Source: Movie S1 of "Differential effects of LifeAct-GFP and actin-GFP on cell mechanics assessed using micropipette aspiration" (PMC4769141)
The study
The authors use micropipette aspiration to deform single human bone marrow mesenchymal stem cells, and compare unlabelled cells with cells expressing LifeAct-GFP or actin-GFP, two ways of making actin visible in living cells. They ask whether either label affects cell mechanics.

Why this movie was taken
It shows a control cell, neither transfected nor transduced, so there is no fluorescent marker. It is a single brightfield view: the rounded, trypsin-detached cell is on the left and the glass micropipette (inner diameter 7-8 µm in the methods) is on the right. In the standard protocol, a 50 Pa tare pressure attaches the cell, then suction is stepped to 0.76 kPa at 0.38 kPa/s and held, with an image every 2 s for 3 min at room temperature. No clock is visible in the frames supplied, and the file's frame count does not clearly match that interval, so real timing is uncertain. The caption gives a 10 µm scale bar, not visible in those frames.

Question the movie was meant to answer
How do the shape, edge and contents of an unlabelled cell behave while it is under suction from the micropipette?

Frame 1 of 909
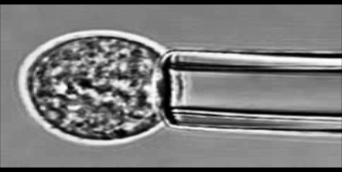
This mesenchymal stem cell has sealed against the pipette mouth and pushed a short, blunt tongue of its surface inside, so the frame probably catches it at the tare pressure or early in loading. The tongue's leading edge lies about half a bore width in, while most of the cell remains outside.

Trypsin has cut the cell's adhesions, so stress fibres anchored to a substrate should be gone. In rounded cells generally, a thin actomyosin cortex under the membrane carries tension and resists suction, while cytoplasm, remaining cytoskeleton and nucleus add viscous and elastic resistance. Suction pulls on the patch of surface spanning the mouth; how far and how fast the tongue advances reports stiffness and creep. Because this cell carries no label, it gives the baseline for judging whether LifeAct-GFP or actin-GFP alters those mechanics.

The body is an ovoid elongated along the pipette axis, roughly 20 µm across judging by the bore; suction may have stretched it, or it may have detached that way. Its margin is smooth, without obvious blebs, suggesting that membrane and cortex are still attached. Densely packed granules, probably organelles and vesicles, fill the cytoplasm and obscure any nuclear outline. The cortex itself cannot be seen without a marker.

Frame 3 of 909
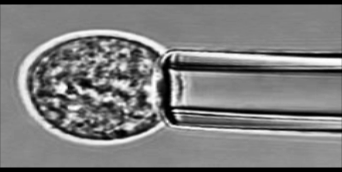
The cell holds its shape against the suction over these two frame steps. The tongue's leading edge stays about half a bore width inside the pipette, the body keeps its ovoid outline, and the margin remains smooth with no bleb. The granules also keep essentially the same arrangement, so there is no visible flow of cytoplasm toward the mouth.

Cortical tension and the resistance of the cell interior are probably balancing a small, steady pull, as expected at the tare pressure. The interval may equally be too short to show the start of loading or slow viscoelastic creep, and with the frame timing uncertain, this stillness cannot yet be read as stiffness. It does give a stable starting position against which any later advance of the tongue can be measured.

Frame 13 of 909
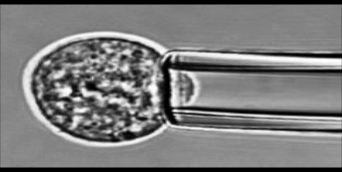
The cell is now yielding to suction. Its tongue has advanced from about half to roughly 0.8 of a bore width past the mouth, some 2 µm, and its blunt front has become a rounded cap. This probably marks the start of the pressure step: a patch of surface held at the mouth bulges inward until cortical tension and interior resistance oppose the added load. Two time points cannot separate rapid elastic deformation from early creep.

The rest of the cell feeds this advance. Its rear margin moves about 1 µm toward the mouth while its width barely changes, so the body shortens along the pipette axis. Granules in the rear half shift with it and largely keep their neighbours, as expected if the cytoplasm moves as a connected, viscoelastic mass rather than streaming freely. Texture inside the cap suggests that cytoplasm has entered, although refraction near the glass limits that reading. The outer margin remains smooth, without visible blebs.

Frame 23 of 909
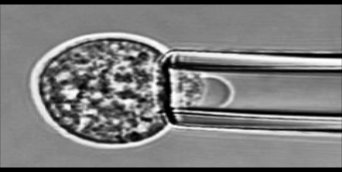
The cell surface has probably torn free of its cortex at the tip of the tongue, forming a bleb under suction. The leading edge jumps from about 0.8 to 1.7 bore widths past the mouth, yet granular cytoplasm reaches only about 0.9. A smooth, clear cap some 5 µm long lies beyond it, behind a sharp curved boundary. The whole jump falls between two successive recorded images, nominally about 2 s apart.

Once membrane-cortex links fail, cytosol can inflate the freed membrane while the cortex left behind holds back organelles. In other human mesenchymal stem cells, detachment needs only about 0.15 kPa (median), well below the nominal suction here, and LifeAct shows the membrane moving ahead of the actin cortex (PMC4255193). A LifeAct-GFP cell filmed in this study likewise leaves a bright cortex behind a cap that starts out dim. That makes an organelle-free, actin-rich cap less likely here, but without a marker this cell's boundary cannot be identified as cortex.

The rear margin moves another 1.5 µm or so toward the mouth and granules inside rearrange, while the outer margin stays unblebbed, so any detachment is local. The body shrinks by roughly the volume the tongue gains, about 300 µm³.

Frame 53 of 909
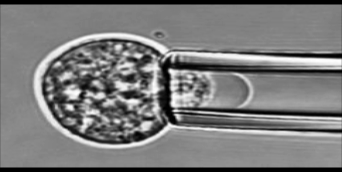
The cell is now creeping into the pipette at a falling rate, so the rapid tearing phase has probably given way to slower viscous flow. The tip moves from about 1.7 to 2.2 bore widths past the mouth in three successive advances of roughly 1.7, 1.1 and 1 µm. The pauses between them belong to the recording, which shows each image for about ten frames, so this interval nominally spans 6 s.

The clear cap outgrows the granular core: the organelle front advances only about 1.6 µm and now bulges forward. Cytosol probably filters past a cortex or cytoskeletal mesh that still holds back organelles, which fits a growing bleb, though a spreading organelle-free actin layer remains possible. Deceleration could come from rising membrane tension, drag through the mesh, or new actin assembling under the membrane, none of which is visible here.

The body supplies this volume: its rear margin retreats about 0.5 µm, while rear granules keep their neighbours and the outer margin stays unblebbed.

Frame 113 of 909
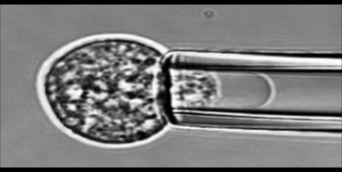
The cell has settled into nearly steady creep, with its membrane running ahead of its organelles. The tip advances from about 2.2 to 2.75 bore widths past the mouth, in increments that fall only slightly, from roughly 0.8 to 0.65 µm. Continued deceleration would suggest membrane tension building to a limit or a new cortex stiffening the cap, so neither seems strong yet.

The granular front advances only about 1.3 µm against the tip's 4 µm, stretching the clear cap from about 7 to 10 µm. Its boundary stays sharp and no granules visibly escape, supporting a persistent mesh that passes cytosol but holds organelles; drag through it probably sets the pace. Because bilayers stretch only a few percent before rupturing, the added surface must come largely from folds, other reserves or membrane drawn from the body.

The rear margin retreats about 0.6 µm while nearby granules keep their neighbours, so the body probably supplies fluid without large-scale mixing.

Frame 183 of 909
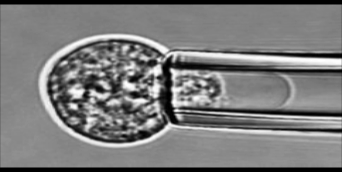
The cell keeps feeding fluid into its clear cap at a slowly falling rate, and the granular core lags further behind. The tip moves from about 2.75 to 3.3 bore widths past the mouth, averaging some 0.55 µm per advance against 0.67 before, while the granular front gains only about 1 µm, so the cap grows from 10 to 13 µm.

The body appears to pay for this by volume. Its rear margin retreats about 0.5 µm with little change in width, which by rough geometry is about 150 µm³, close to the 170 µm³ the tongue gains. The tongue's surface grows by about 90 µm², more than the shortening body would release, so membrane folds or other reserves probably supply the rest.

The granular front is becoming uneven, with a few specks just beyond it along one wall. The retaining mesh may be loosening there, although blur near the glass leaves this tentative. Rear granules still keep their neighbours, and the outer margin stays free of blebs.

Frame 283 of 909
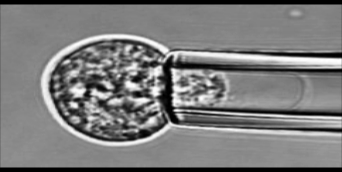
The cell's clear bulge is meeting growing resistance, so its creep slows markedly. The tip advances from about 3.3 to 3.7 bore widths past the mouth, averaging roughly 0.3 µm per image step against 0.55 before, and moves slower late in the interval than early on. This revives the possibilities I gave little weight at frame 113: if suction is constant, membrane reserves may be running low and tension rising, or a new cortex may be assembling beneath the cap. Fluid could also be filtering more slowly through a compacting core. The tip's fainter outline may only be a focus change, so it cannot decide between them.

The granular front gains just under 1 µm, lengthening the cap to about 15 µm. Specks stay close to that front rather than scattering, so the loosening suspected earlier has not become a breach. The rear margin retreats another 0.5 µm, still roughly enough to supply the tongue's volume, and rear granules keep their neighbours beneath an unblebbed margin.

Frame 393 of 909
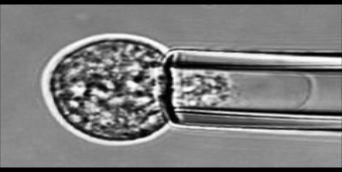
The cell's creep is levelling off, while the barrier holding back its organelles begins to leak. The tip gains only about 1.3 µm, reaching roughly 3.9 bore widths past the mouth. If each recorded image lasts about ten frames, that averages near 0.12 µm per image against 0.3 before, with the later part slowest. Rising membrane tension, depleted surface reserves or a new cortex under the cap could each oppose the suction. The tip stays rounded and does not retract, so nothing shows myosin contraction.

The granular front advances about 0.6 µm and loses its smooth rim. Specks appear progressively up to 2-3 µm ahead of it, so small organelles or cytoskeletal fragments are probably slipping through local gaps in the retaining mesh. Focus shifts by the last frame, but the specks spread before then. Most granules stay behind, so the mesh is loosening rather than collapsing. The rear margin barely moves, as expected when the tongue draws so little volume.

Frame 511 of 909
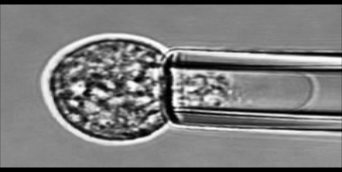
The cell's surface has almost stopped yielding to suction, but the organelle-filled core of its tongue is still creeping inward. The tip gains only about 0.4 µm, still near 3.9 bore widths past the mouth, or roughly 0.03 µm per image against 0.12 before. The tongue now needs so little volume that the rear margin does not measurably move, and body granules hold their places. Rising membrane tension or a rebuilt cortex beneath the cap could both produce this plateau. In freely formed blebs, a rebuilt cortex commonly pulls the membrane back over one to two minutes (PMC4632591), but this tip does not retract, perhaps because suction holds it out.

Granules within the tongue move forward together by about 0.5-0.6 µm while keeping their neighbours, so the core slides as a connected gel, at least as fast as the tip. A few distinct specks lie about 3-4 µm ahead of the dense front, mostly toward one wall, and reach about 1 µm farther than before. The creeping core probably carries them for much of that distance, with some slip through gaps in the retaining mesh. Most organelles stay behind, so the leak remains selective and the mesh still holds.

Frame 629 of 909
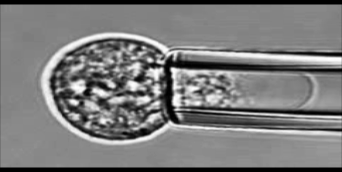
The cell's surface has stopped yielding, and its tip may be beginning to slip back. It stays near 3.9 bore widths past the mouth for most of the interval, then ends about 0.2 µm behind its farthest point, close to the limit of what can be measured. A liquid-like cell under constant surface tension would keep flowing once its tongue was longer than the bore radius, so tension has probably risen or an elastic layer now resists. If the nominal 0.76 kPa acts fully, Laplace's law puts surface tension near 2 mN/m, far above the membrane tension usual in resting cells. This favours a strained membrane, a rebuilt cortex or support from the pipette wall, which brightfield cannot separate.

The core keeps moving although the tip does not. Tongue granules advance together by another 0.4-0.5 µm, and material gathering at the dense front carries it forward about 1 µm. Because the tongue is no longer growing, clear fluid probably seeps back through the mesh as the core pushes in. The specks ahead drift forward with the core rather than scattering through the cap, so they are probably tethered or held in loosened mesh. Body granules keep their neighbours beneath an unblebbed margin.

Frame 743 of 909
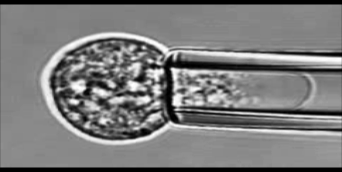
The cell's tip is now drawing back slowly while the organelle core behind it still moves forward. The tip retreats about 0.3 µm, and its inner and outer outlines shift together in a steady trend, so a focus change is an unlikely cause. Pulling a surface back against steady suction needs a new inward force, most simply a contracting cortex rebuilt under the cap. A small fall in suction would look the same, and no pressure trace excludes it. The rear margin stays still, as the volume returned is too small to show in the body.

Tongue granules advance another 0.3-0.4 µm and mostly keep their neighbours, so the core still behaves like a slowly sliding gel. The dense front gains perhaps 0.8 µm, and specks along the pipette wall become slightly more numerous and reach perhaps 0.5-1 µm farther, so the clear cap shortens from both ends. Because the tip is retreating, bulk flow toward it cannot be carrying them. Slow extension of the core, with relaxation of its retaining mesh, fits better, and fluid from the cap probably passes back through that mesh.

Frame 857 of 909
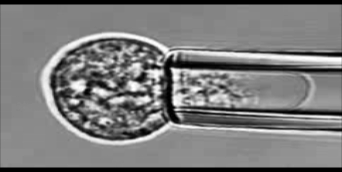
The cell goes on withdrawing its tip, so it is no longer in simple balance with the suction. The tip retreats about another 0.35 µm, at the same slow pace as before, while the rear margin and body granules stay still. Freely formed blebs usually stop growing within about 10-30 s, rebuild a cortex and retract over one to two minutes (PMC4632591). This cap grew for longer and withdraws only slightly, as expected if a new cortex contracts against the pull. In other mesenchymal stem cells aspirated this way, about 8-10% also shortened during the last minute (PMC4255193). A slow loss of suction remains possible.

The organelle core has not stopped either. Its granules move forward about 0.3 µm among the same neighbours, the dense front gains about 0.5 µm, and a few specks keep edging ahead along the wall. The clear cap therefore continues to shorten from both ends. Most of it is still free of organelles, so the retaining mesh is extending and loosening at its edge rather than breaking open.

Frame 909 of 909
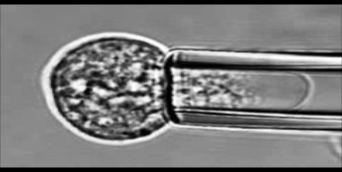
The cell ends the recording with its tip still creeping back and its organelle core still edging in. Over this short interval each moves only about 0.1 µm, but both continue the earlier trends: the tip now lies about 1 µm behind its farthest point, near 3.75 bore widths past the mouth. Its rear margin and body granules stay in place, and the outer margin never blebs. Most organelles remain out of the cap, and about a third of the tongue is still clear.

The backward shift has built up steadily, so weak contraction of a rebuilt cortex is a reasonable explanation. A gradual loss of suction would also fit, and whether strained membrane, cortex or wall support carries most of the load stays unresolved. Marking actin, recording pressure or releasing the suction would help separate them.

For the label comparison, this unlabelled cell shows that a clear, bleb-like cap can form without any actin probe. Tongue length here probably combines deformation of the granular core with membrane detachment, so reading it as whole-cell stiffness alone could mislead.

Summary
Suction pulled this rounded stem cell into the pipette in two layers, with its membrane and fluid running ahead of its organelles. Late in the recording the membrane drew back slightly while the organelles kept coming. Times are nominal, at 2 s per ten frames, the interval at which the image changes.

Frames 1-3 (start): a short tongue holds still.
Frames 13-23 (about 3-5 s): the tongue bulges, then within one image the tip jumps ahead of the granular core. A clear cap forms, probably because membrane tears from its cortex and cytosol fills the space.
Frames 53-283 (10-57 s): the cap creeps forward, slowing, to about 15 µm long while the core lags. The rear margin advances toward the mouth, supplying volume.
Frames 393-511 (80-102 s): the tip fades to a plateau near 3.9 bore widths, specks lie ahead of the organelle front, and the core keeps sliding in.
Frames 629-909 (126-182 s): the tip retreats slowly, ending about 1 µm behind its farthest point. Tongue granules advance about another 0.8 µm, so the cap shortens from both ends.

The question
The movie answers this partly. For shape, the answer is clear: the body shortens by about 4 µm and narrows only slightly, while the tongue lengthens quickly, then slowly, then draws back a little (frames 1, 23, 283, 511, 909). The body loses roughly the volume the tongue gains, about 1100-1300 µm³. The outer margin stays smooth and unblebbed throughout, while the aspirated edge forms a bleb-like cap (frame 23 onward). The contents separate: most granules keep their neighbours, trail the tip and continue into the cap after the tip has stopped (frames 283, 511, 909).

The movie cannot show whether cortex detached or re-formed, or give stiffness, because it has no actin marker, pressure trace or certain clock. One cell also cannot show whether labels alter mechanics.

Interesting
1. The membrane outruns the organelles within a few seconds. This suggests local membrane-cortex detachment, making tongue length a mixed measure of adhesion and stiffness. I am confident of the separation and fairly confident of its cause: a LifeAct-GFP cell from the same study leaves a bright cortex behind a dim new cap, and in related work weak membrane-cortex adhesion lets stem cells bleb at low suction, while active ezrin reduces blebbing (PMC4255193). Imaging membrane dye with an actin marker in a single-cap cell like this one would test it.

2. Apparent surface area rises by roughly a quarter, beyond what bilayer stretching allows, before creep stops. The cell probably unfolds membrane reserves until tension or a new cortex resists. I am moderately confident about reserves and unsure about the stop. Measuring tension with a Flipper probe, depleting reserves by hypotonic swelling, or blocking actin assembly with latrunculin after cap formation would help.

3. The tip retreats while the core still advances. A new cortex may be contracting weakly in the cap as the retaining mesh relaxes and lets fluid back, as about 8-10% of such cells shorten late in aspiration (PMC4255193); a slow loss of suction is the main alternative. I am confident of both movements and unsure of their cause. A pressure trace with LifeAct imaging, or blebbistatin added after the plateau, could separate these.

